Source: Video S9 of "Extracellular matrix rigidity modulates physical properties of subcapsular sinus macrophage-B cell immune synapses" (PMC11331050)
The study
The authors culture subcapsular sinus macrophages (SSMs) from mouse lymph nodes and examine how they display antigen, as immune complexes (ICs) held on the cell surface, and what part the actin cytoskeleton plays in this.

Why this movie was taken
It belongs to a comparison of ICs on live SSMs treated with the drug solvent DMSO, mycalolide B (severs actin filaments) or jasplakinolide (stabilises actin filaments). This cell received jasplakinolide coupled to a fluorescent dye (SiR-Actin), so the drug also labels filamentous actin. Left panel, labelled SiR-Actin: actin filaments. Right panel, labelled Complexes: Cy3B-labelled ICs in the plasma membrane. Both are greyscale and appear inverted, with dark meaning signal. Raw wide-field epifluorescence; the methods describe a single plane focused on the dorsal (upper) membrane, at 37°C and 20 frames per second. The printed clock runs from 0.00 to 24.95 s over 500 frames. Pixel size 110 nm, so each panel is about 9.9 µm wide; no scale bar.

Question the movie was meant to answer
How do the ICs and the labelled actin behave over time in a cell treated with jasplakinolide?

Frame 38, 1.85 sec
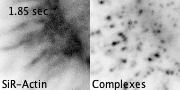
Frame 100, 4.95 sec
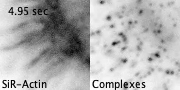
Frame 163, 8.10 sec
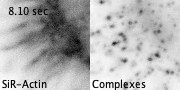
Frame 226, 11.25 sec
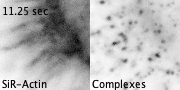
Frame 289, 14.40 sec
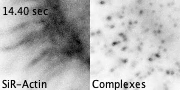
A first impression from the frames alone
A single dim complex appears to switch repeatedly between the same two sites along an actin bundle. Per the notes, this dim complex changes place near 1-2, 6, 8.5, 11.4 and 19 s. Each time it moves about half a micrometre along the bundle, rests for seconds, and returns to a former site, while its bright neighbour and the bundle keep their places. Free or simply slowed diffusion would not be expected to favour two sites. Established work describes corrals and anchored pickets in other cells. My inference is two lasting traps joined by a guided path such as a ridge or bundle, still crossable while the filaments carry jasplakinolide. Identity across each hop is inferred, and two dim complexes brightening and dimming in turn could mimic it.

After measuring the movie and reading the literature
One "immobilised" immune complex switches between two spots
On one macrophage whose actin was stabilised with jasplakinolide, one faint antibody-antigen cluster appeared at two spots about half a micrometre apart in turn, switching at least seven times in 25 seconds while its bright neighbour stayed put; what holds it at the two spots is unknown.

What could not be tested comes first. There is one jasplakinolide live movie and no DMSO twin; channel registration and axial position are unknown. The claim is therefore one complex in one cell, and the nature of its holding sites is open.

Immune complexes on macrophages are held by Fc receptors, and the source paper argues that the actin cortex restrains them. For jasplakinolide it says all complexes are immobilised, citing this movie. Most here do stay put. One faint complex, beside a bright stationary one, does not. It is seen either at site A or at site B, about 0.55 um apart, almost never at both and never at neither (r about -0.9). A time-shifted control never fell below -0.33. Seven switches were counted, with dwells from 0.55 to 7.55 s, matching the first reader's times. Each visit returns to nearly the same place, and slower crossings pass between the sites.

Focus, drift and compression do not explain it: switches miss the probable key frames, and neither sharpness, field shift nor labelled actin changes at those times.

Is it one particle with two preferred sites? A featureless box almost never reproduces so little time in the middle with so few switches. But three measurements hold the claim back. Site B is dimmer than A on every visit, which fits a change of height or a tilting fold as well as a hop. A stop-and-go particle that always makes long jumps would look as tightly clustered in 13% of runs. And switch times coincide marginally with changes at other sites (P from 0.01 to 0.09 depending on a window chosen afterwards), so a shared local disturbance is not excluded. The visible bundle does not shift with state: 0.25 px would have been detected. An unresolved fold would not.

The bundle as a guide is not shown; the path lies about 0.3 um off its axis. The absence of an equal case in the untreated and mycalolide B movies (0 of 2) is weak, because injected copies at 25 grey levels were found only about half the time.

Source Figs. 2, 3, 4, 6, S6 and S8 do not show it. Back-and-forth hopping between two wells is published for a toxin receptor, and hopping between two actin compartments for potassium channels. What remains new is one example on an Fc-receptor-held complex under jasplakinolide. It qualifies "immobilised all" for one complex, not the population.

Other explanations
1. Complex riding on a thin protrusion or fold that flips between two postures: about 20%. For: B dimmer than A; fixed path. Against: the labelled bundle does not move with state (difference rms 1.01, random-time null 1.04; a 0.25 px shift would give 1.78). An unresolved or unlabelled fold, or a flexible tail on the bright complex, escapes this test.
2. Stop-and-go motion with no preferred sites: about 7%. Clustering P=0.0086 for free stops but 0.13 if every jump is long.
3. Two dim complexes alternating: about 3%. Against: shift null, both-on 1%, intermediate positions. Independent blinking is excluded more firmly than coupled blinking.
4. A shared local disturbance (tension, focus) moving several complexes: about 4%. For: pooled coincidence with five other sites within 3, 5, 7 frames has P=0.09, 0.03, 0.01-0.02 under local jitter; windows were chosen afterwards and sites were selected. The stronger circular-shift P values are inflated because all sites switch more early on. Against: no field-wide signal; frames 228 and 379 stand alone in a check.
5. Compression or a display artefact: about 1% as the whole cause; it may sharpen crossings.

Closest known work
Nearest: PMC3536804 (opened at matching passages): toxin receptors hop back and forth between two adjacent wells; double-well potential from one 68 s trajectory; hopping in about 5% of analysable trajectories. Same: repeated two-well switching. Different: raft domains, another receptor, no actin stabilisation.
PMC5500227 (opened at matching passages): a potassium channel trajectory hopping between two actin-bounded compartments, and antipersistent return to the site just left. Different: protein, cell, no jasplakinolide.
PMC11331050 (source, opened): same complexes, confinement and mobility states, no two-site return.
PMC10320350 and PMC2518865 (abstracts only): compartment modelling; virus on protrusions.
Left as new: one example for an Fc-receptor-held immune complex under jasplakinolide.

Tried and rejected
First guess, the pair at (40,22)/(46,22), does not move. Single-frame Gaussian fits hit their bounds in y and width, so x only was used and visit averages replaced them. Anticorrelation alone is common: 146-159 distinct pairs in S9; 18 S9, 3 S8 and 6 S7 pairs pass stricter criteria, mostly with three switches; the target ranks first (level separation 6.7, next 5.0). Five other S9 places look exclusive, but they were picked for anticorrelation and normalised by percentile, so they do not count as independent repeats. The earlier statement that the two sites are similarly bright is withdrawn in favour of "B dimmer". My earlier dismissal of synchrony with (51,77)/(47,79) was too strong; it is now left open as marginal. Dwell lengthening with time rests on eight dwells and is not claimed.

